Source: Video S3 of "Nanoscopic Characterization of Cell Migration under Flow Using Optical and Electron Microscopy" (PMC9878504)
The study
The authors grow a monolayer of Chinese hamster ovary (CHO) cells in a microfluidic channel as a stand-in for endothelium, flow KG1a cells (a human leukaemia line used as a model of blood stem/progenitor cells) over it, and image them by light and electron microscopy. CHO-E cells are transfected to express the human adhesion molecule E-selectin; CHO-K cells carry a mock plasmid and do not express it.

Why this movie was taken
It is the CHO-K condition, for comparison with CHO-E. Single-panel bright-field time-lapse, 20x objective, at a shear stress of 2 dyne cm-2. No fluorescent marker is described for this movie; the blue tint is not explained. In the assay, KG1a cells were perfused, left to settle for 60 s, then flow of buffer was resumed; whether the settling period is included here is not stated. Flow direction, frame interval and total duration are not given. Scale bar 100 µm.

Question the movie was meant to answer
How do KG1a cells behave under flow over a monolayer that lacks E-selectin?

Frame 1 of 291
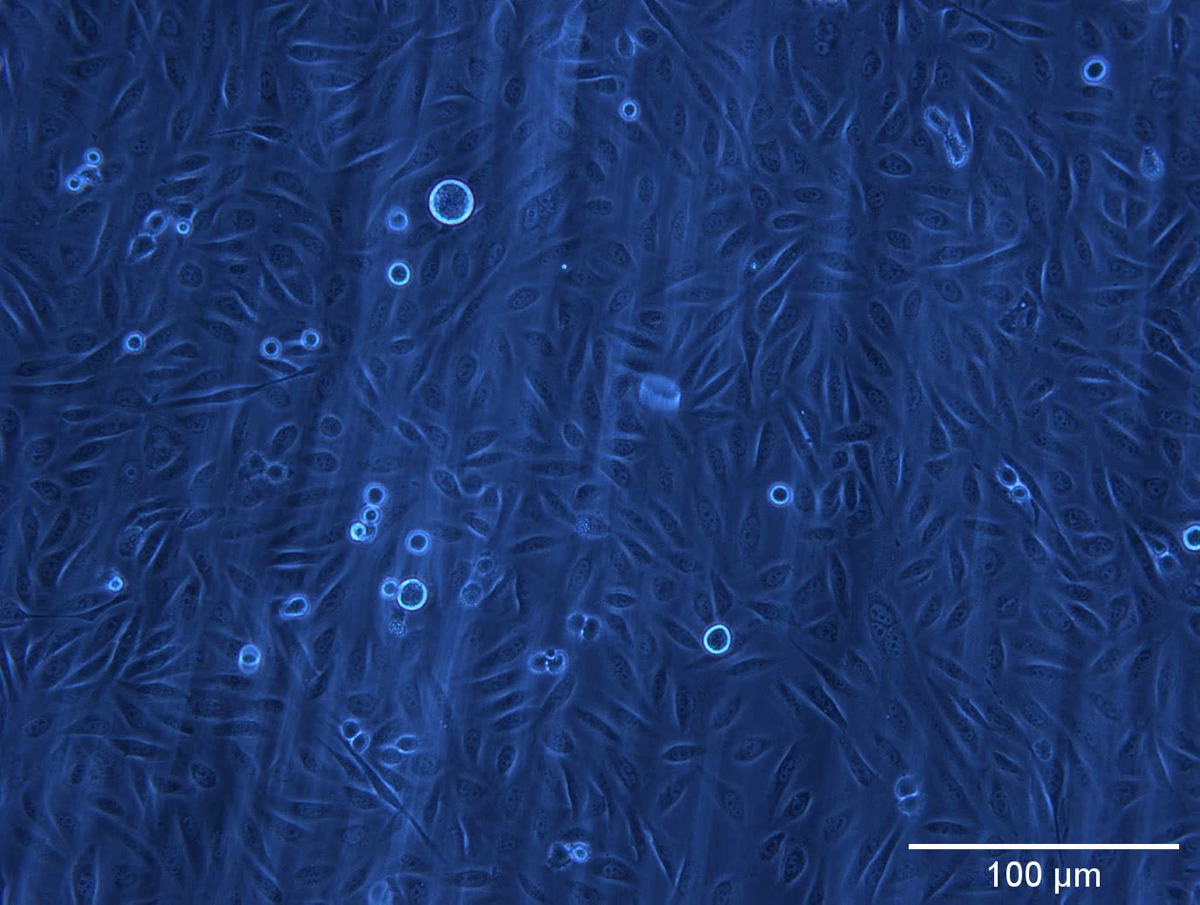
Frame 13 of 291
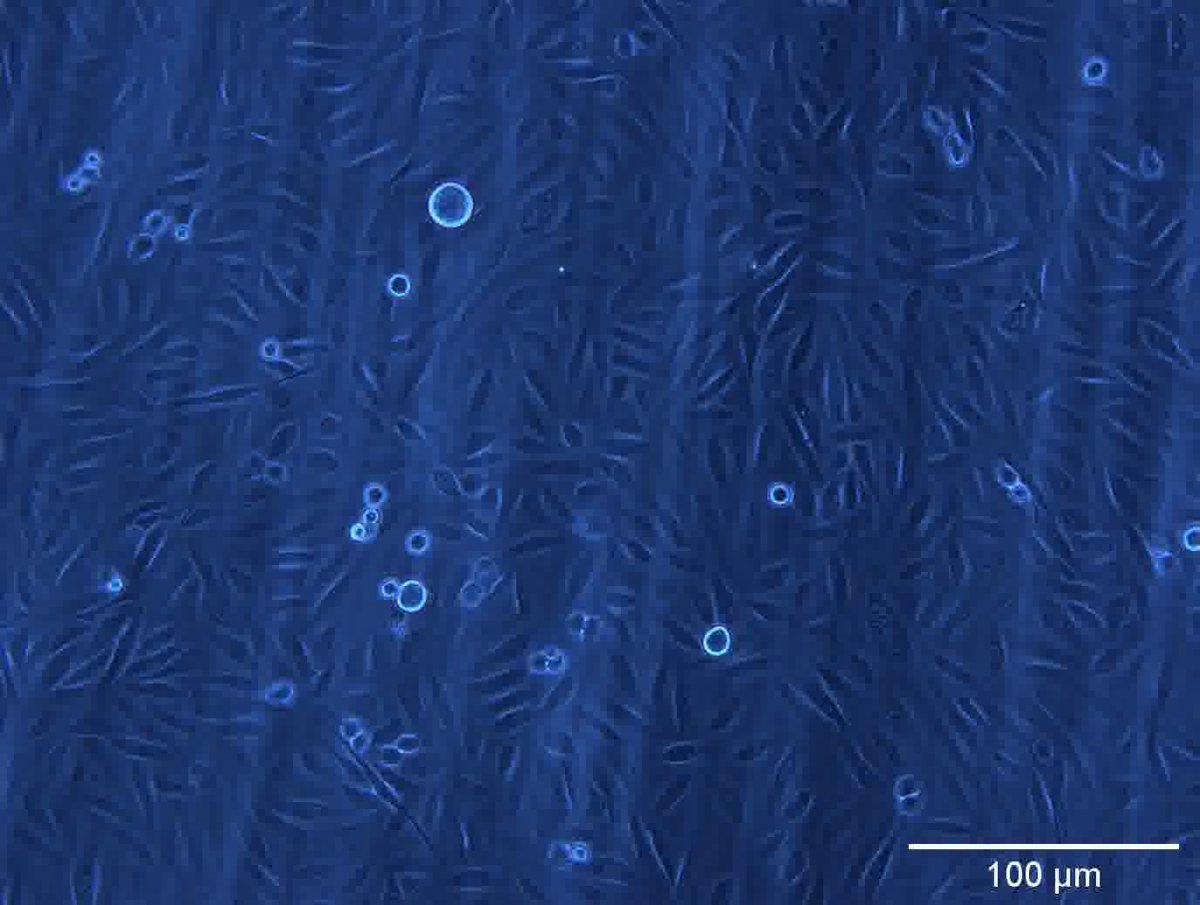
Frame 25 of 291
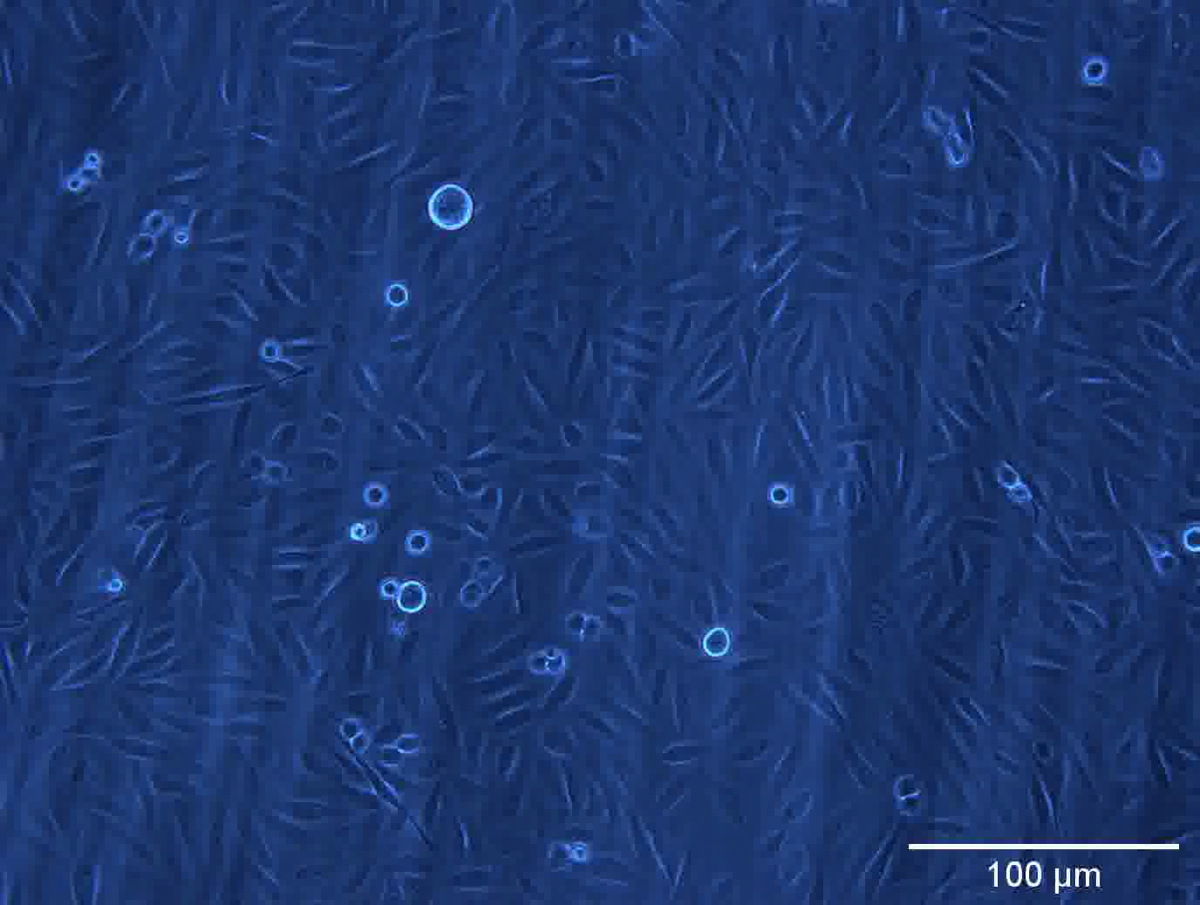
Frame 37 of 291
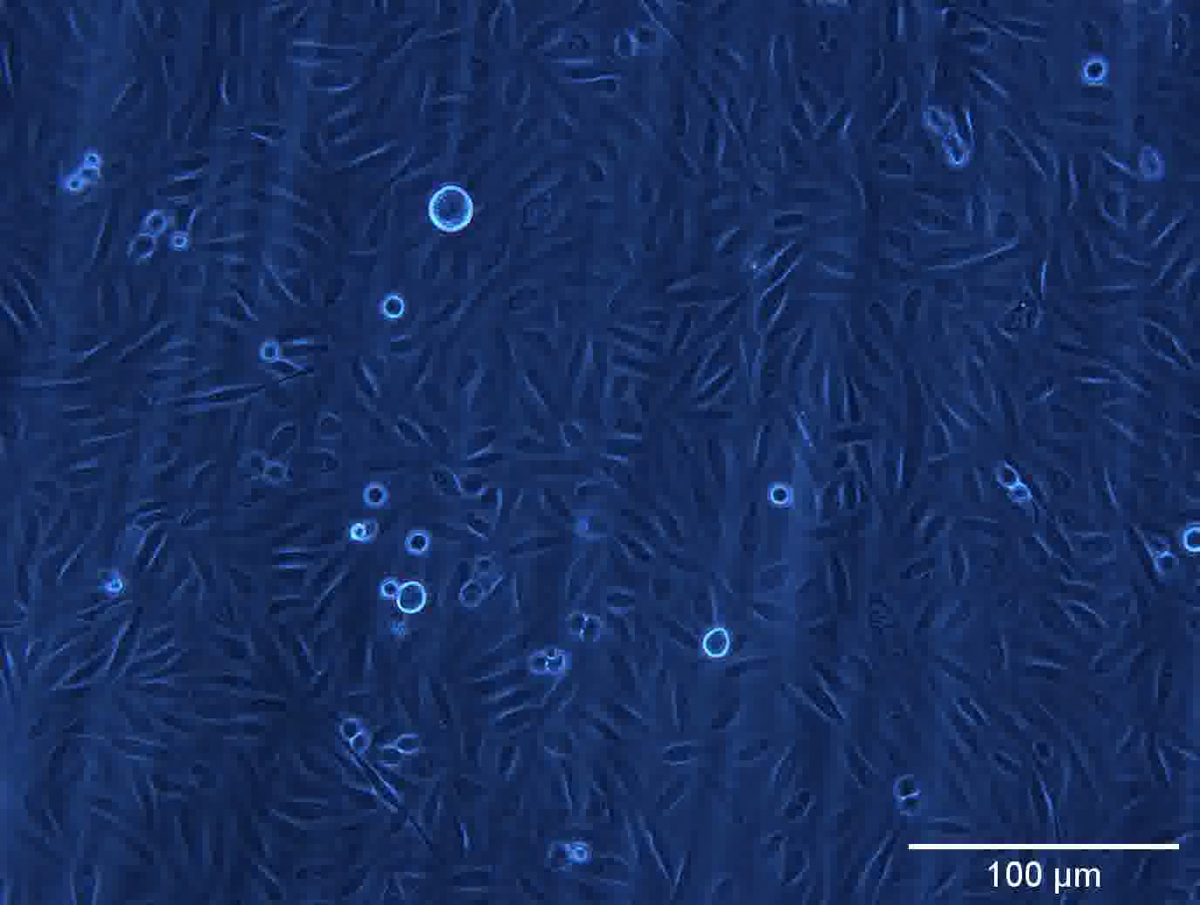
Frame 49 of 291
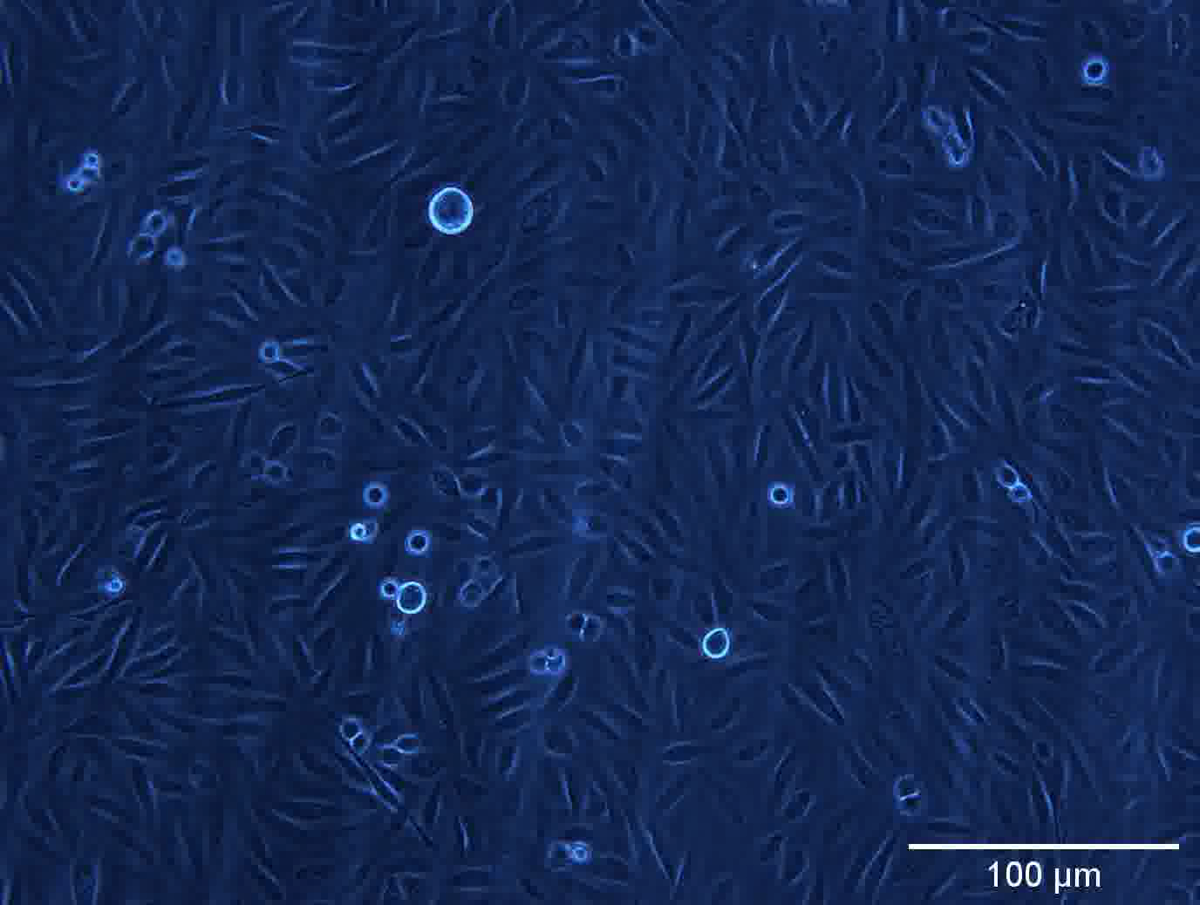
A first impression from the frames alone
Largest cell slides about 13 µm with slowing creep and elongates at nearly constant width. Seen: the cell moves downstream by most of its own diameter without release. Its creep slows from the first to the last third, while neighbouring fixed cells show no stage drift. It becomes an upstream-pointing teardrop, lengthening from about 16.5 to 19.5 µm with a width that stays near 16 µm in the contact sheets. Inference: longer at equal width means a larger projected area, so the cell is flattening, spreading or swelling as well as being stretched. The upstream tip also gives ground, so a fixed point anchor with pure stretch does not fit. Slipping contacts, a long unseen membrane tether that stiffens or thickens, or a CHO cell peeling off old matrix contacts could each explain it. Slowing creep is the opposite of the small creepers, which sped up before release.

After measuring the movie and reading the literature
Giant round cell creeps and stretches under flow
On a cell layer that lacks the adhesion molecule E-selectin, one unusually large round cell slid slowly downstream, ever more slowly and without letting go, and was drawn into a teardrop pointing upstream; two other large cells in the same movie did so weakly.

What could not be tested comes first: there is no flow stop, membrane label, side view or cell-type marker, so cause and cell identity stay open.

In this control movie, leukaemia cells meet a layer lacking E-selectin, and the paper records only that they do not tether and roll. The largest round cell nevertheless stays for all 291 frames and moves. Its middle advances 12.8 µm, the front 14.1 and the upstream tip 11.5 µm, and its speed halves from 65 to 32 nm per frame between the first 30 and last 97 frames. The monolayer drifts at most 0.2 µm.

The cell turns from a circle into a teardrop pointing upstream: length 16.6 to 19.2 µm, width 16.4 to 16.1 µm, projected area up 10%. A granule keeps its place inside the outline from about frame 121, so by then it slides. My first fit of four small static cells was noisy, with one apparently 13% taller; a tighter fit gives changes of at most 3%. In that fit the giant cell and a second large cell lengthen 15% and a third 6%. The second slows fivefold; the third, touching a neighbour, is only modestly above noise.

The pattern does not repeat elsewhere. In the E-selectin movie, two larger cells stayed put and five moved and were lost, none lengthening by more than 5%; one smaller cell crept at steady speed and stretched while narrowing. In the EDTA movie one unmoving cell gave contradictory fits. No cell there is as large, so this neither supports nor excludes a size effect.

The first reader inferred flattening, spreading or swelling. The area gain is sound, but a body of revolution gains only 7% in volume; a height loss of about 1 µm would balance that. Height was not seen.

The best reading, at about 55%, is slow viscoelastic extension of unseen upstream attachments under steady drag. No tether is visible, and a CHO cell peeling on retraction fibres would look much the same. The contrast with small creepers is only partly right: the one tracked slowed before it sped up and left.

The source paper shows teardrop cells with trailing tethers on recombinant E-selectin, round tethered cells on CHO-E and slowing rollers, but not this case. Creep on tethers unclear in bright field is published for T. cruzi, and sheared neutrophils elongate. This is a new instance of familiar mechanics in one giant cell and, weakly, two others.

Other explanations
1. A CHO-K cell peeling off old matrix or neighbour contacts on retraction fibres (about 25%; overlaps mechanically with the best explanation). For: size, no E-selectin, other rounded and dividing cells in the layer. Against: it starts as a full circle and travels most of its diameter over unmoved neighbours.
2. Slipping weak contacts without a tether (about 14%). For: sliding, advancing tip, no visible tether. Against: does not by itself predict a pointed upstream end.
3. Active spreading, swelling or migration (about 5%). For: outline area +10%. Against: width constant or slightly smaller; growth only along flow.
4. Artefact (about 1%). Against: drift at most 0.2 µm, and the tighter static-cell control changes at most 3%.
A falling flow rate could contribute to the slowing and was not measured; by itself it does not explain continued lengthening.

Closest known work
Nearest: PMC9878504 (source, opened): teardrop KG1a with rear tethers in SEM. Same shape; differs in E-selectin surface, fixed cells, stronger elongation.
PMC10032539 (opened): T. cruzi dragged by flow on about 40 nm nanotubules unclear in bright field; fast extension then creep, recoil when flow stops. Similar kinetics; differs in organism, size and demonstrated tether and recoil.
PMC4928115 (opened): neutrophils elongate under shear and trail tethers up to 30 µm; P-selectin, rolling, higher shear.
PMC8230032 (opened): review of viscoelastic tether extraction.
PMC8280113 (opened at keyword passages): KG1a tethers elongate on E-selectin, one from 75 to 110 µm.
PMC10165398 (abstract only): retraction fibres when interphase cells round up.
Left as new: a live, non-rolling, slowing slide with teardrop lengthening of one giant cell (weaker in two others) on a selectin-free CHO layer; of unknown identity and cause.

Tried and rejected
Drift and edge artefact: rejected; the first static-cell fit was noisy (one cell +13% height) and was replaced by a tighter one. Swelling as a required inference: weakened. Visible tether behind the giant cell: not found. 'Opposite of the small creepers': partly borne out; the one tracked slowed from about 1 to 0.6 px/frame, then exceeded 2 px/frame before release near frame 45. Size-dependent elongation in Video S1: not found. Frame interval from S1 rollers: dropped, linking biased to slow tracks. A check gave no output; a check tracks of moving S1 cells failed and were redone in a check. A check stopped before the last S2 cell and the strand test, so both are missing.

